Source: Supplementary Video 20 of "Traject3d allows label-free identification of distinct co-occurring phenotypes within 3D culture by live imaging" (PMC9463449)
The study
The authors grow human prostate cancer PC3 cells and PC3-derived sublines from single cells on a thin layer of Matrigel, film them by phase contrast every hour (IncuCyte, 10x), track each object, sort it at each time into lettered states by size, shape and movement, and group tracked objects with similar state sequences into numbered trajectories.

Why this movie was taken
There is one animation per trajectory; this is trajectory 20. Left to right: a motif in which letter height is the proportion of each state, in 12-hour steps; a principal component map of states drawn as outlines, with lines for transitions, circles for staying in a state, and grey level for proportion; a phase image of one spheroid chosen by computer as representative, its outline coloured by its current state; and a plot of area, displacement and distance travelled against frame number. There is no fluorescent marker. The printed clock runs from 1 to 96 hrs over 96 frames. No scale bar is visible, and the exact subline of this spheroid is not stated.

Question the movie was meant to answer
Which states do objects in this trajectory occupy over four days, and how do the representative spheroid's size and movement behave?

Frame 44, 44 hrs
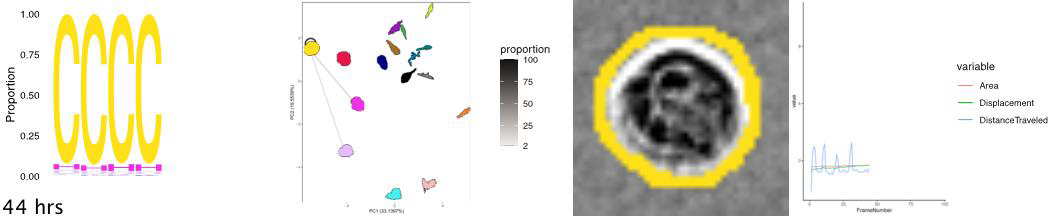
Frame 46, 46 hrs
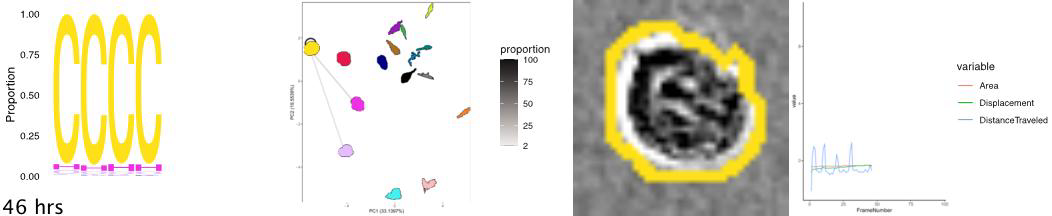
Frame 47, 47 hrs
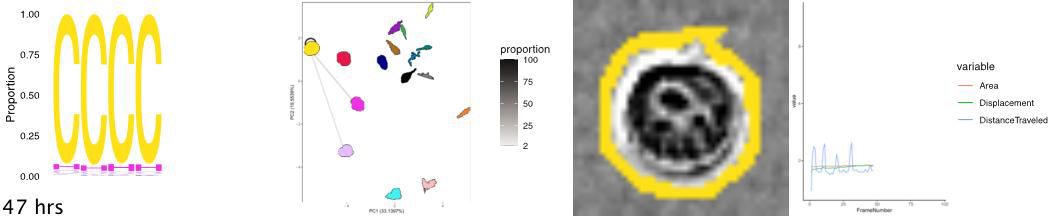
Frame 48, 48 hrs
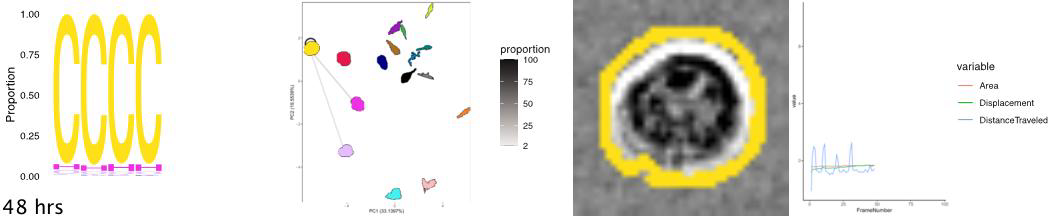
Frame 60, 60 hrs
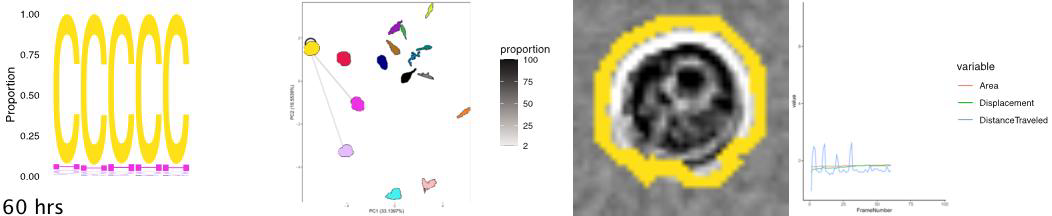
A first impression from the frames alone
A single dark compartment with a pale border recurs inside the compact body for over two days. Seen: a dark core with a pale border appears around hours 34 to 39. It is well formed at 39, 41, 44, 47 and 60, and is followed hourly on one flank from about 78 to 96. It changes between oval, wedge and ring but is usually the most conspicuous interior structure. Established: PC3 acini can form lumens, and cancer cells in soft matrix can engulf neighbours or form large vacuoles. Inference: it could be an early eccentric lumen, a cell-in-cell structure, a vacuole, or the nucleus or nucleolus of one large cell. The background scores only outlines, so an internal event like this would be invisible to state C. The identity across hours 48 to 60 and 75 to 78 is not secure.

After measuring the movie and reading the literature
Lasting dark spot probably marks a cell nucleus
In one filmed cancer-cell body, a dark spot with a pale ring lasts over two days; it is real and looks most like an ordinary nucleus with a large nucleolus, but no stain was available to prove it.

What cannot be tested comes first: there is no stain, z-stack or refocusing in these files, so the identity of the structure is inferred.

The observation holds, for one object. Every hourly frame was inspected. From about hour 33 one dark core with a pale ring is usually the most conspicuous internal structure. Tracked through time, its closed-ring signal exceeds all 60 rotated and shuffled versions of the same images in 4 of 4 windows after hour 33, narrowly at hours 65-80. The two earlier windows fail, but only just, so the structure may already have been there. Averages of hours 78-87 and 88-96 show one crisp disc. A single-frame test was weak; the case rests on persistence. The jump at hours 75-78 is bridged by the core crossing the centre at hour 75, though hour 76 is unreadable.

The best reading is the plainest: a nucleus with a large nucleolus, about 65%. At an assumed 1.22 um per pixel the ring spans about 12 um, like a PC3 nucleus; by the printed bar it is about 17 um, which is too large for a usual one. Nucleoli are optically dense and vacuoles are not. The body about doubles in volume with no wall seen, unlike trajectory 11.

Support comes from 1 of 5 other movies. In trajectory 22 the eye follows one ringed core, then two, their loss at about hour 64 as the body rounds, and many smaller cores afterwards, without a split. That suggests nucleoli passing through one mitosis without cytokinesis. The automated numbers only partly agree: large-spot contrast falls one hour later than the rounding, spot counts overlap those before it, and the area drop is no larger than another hourly change. It is also a different object.

A dense inclusion with a halo, or an engulfed corpse, is not excluded in trajectory 20. A lumen is unlikely because the core is the darkest zone and no cell walls are seen. Focus changes may explain fading frames and the apparent onset.

The paper prints this object in Supplementary Fig. 11B without comment found. Texture was excluded because of focus, so state C is blind to the structure, as the reader said. Label-free nucleoli are known, as are failed cytokinesis in spheroids and non-dividing enlarged PC3 cells. The finding is real but probably ordinary. The one lead left is that some representative "spheroids", here 2 objects, may be single cells that do not divide; this needs nuclear and membrane dyes and counts.

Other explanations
Dense inclusion, vacuole, lipid or autophagic body with phase halo (about 15%): allows persistence and wandering. Against: a watery vacuole should not have the densest core; trajectory 22's cores disappear with rounding by eye (1 event). Not excluded in trajectory 20.
Cell-in-cell or engulfed corpse (about 9%): dark core in a pale space fits the look. Against: no uptake of a neighbour seen; core of 4.5-6 um is small for a live cell. Its size over time was judged by eye only, not measured.
Eccentric lumen (about 4%): lumens are expected in this culture format. Against: needs several cells, yet no walls are seen; its core is the darkest zone, not a pale one.
Focus or texture artefact (about 7%): the authors dropped texture because focus varies. Against: coherent over 60 h, above all rotated nulls in 4 of 4 windows, no significant link to sharpness. Focus may explain fading frames and the apparent onset. No refocusing test is possible.

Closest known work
Nearest: PMC11169520 (opened). Label-free holographic microscopy shows nucleoli as optically dense bodies within the nucleus in many lines, confirmed by fibrillarin and PES1. Same: unstained dense nucleolus. Left as new: only that one seems followable for 60 h in a low-resolution gel culture, which is not a new biological finding.
PMC9296737 (opened): PC3 nuclear dimensions. Differs: fixed 2D cells.
PMC5438690 (opened): cytokinesis failure gives binucleate cells in TSA/pc, Hek293 and HeLa spheroids. Same kind as the trajectory 22 reading. Differs: labelled, other lines, large spheroids.
PMC10338627 (opened): PC3 cells enlarge without dividing after cisplatin, and occur at low numbers untreated. Differs: 2D.
PMC9957731 (abstract only): endomitosis and failed cytokinesis in ovarian cancer organoids.
PMC7563411 (abstract only): entosis review; similar look, but describes a crescent host nucleus, which is not resolved here.

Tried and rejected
Single-frame global ring maximum against phase-randomised surrogates: drawn to edge arcs, weak in trajectory 20. It registered trajectory 22's visible cores (75 and 81% of frames at h33-64, 100% at h78-96), so it finds a clear case. It also gave a coherent position in trajectory 11 at h1-32 (p=0.0025), so position coherence alone is not specific. Trajectory 6 gave none.
First version of that script printed nothing.
Fixed-position averaging fails at h33-74 because the structure moves.
Spot counts in trajectory 22 include edge texture and do not confirm the sequence read by eye.
Onset at h33 not accepted as an event: earlier windows are near the top of the null.

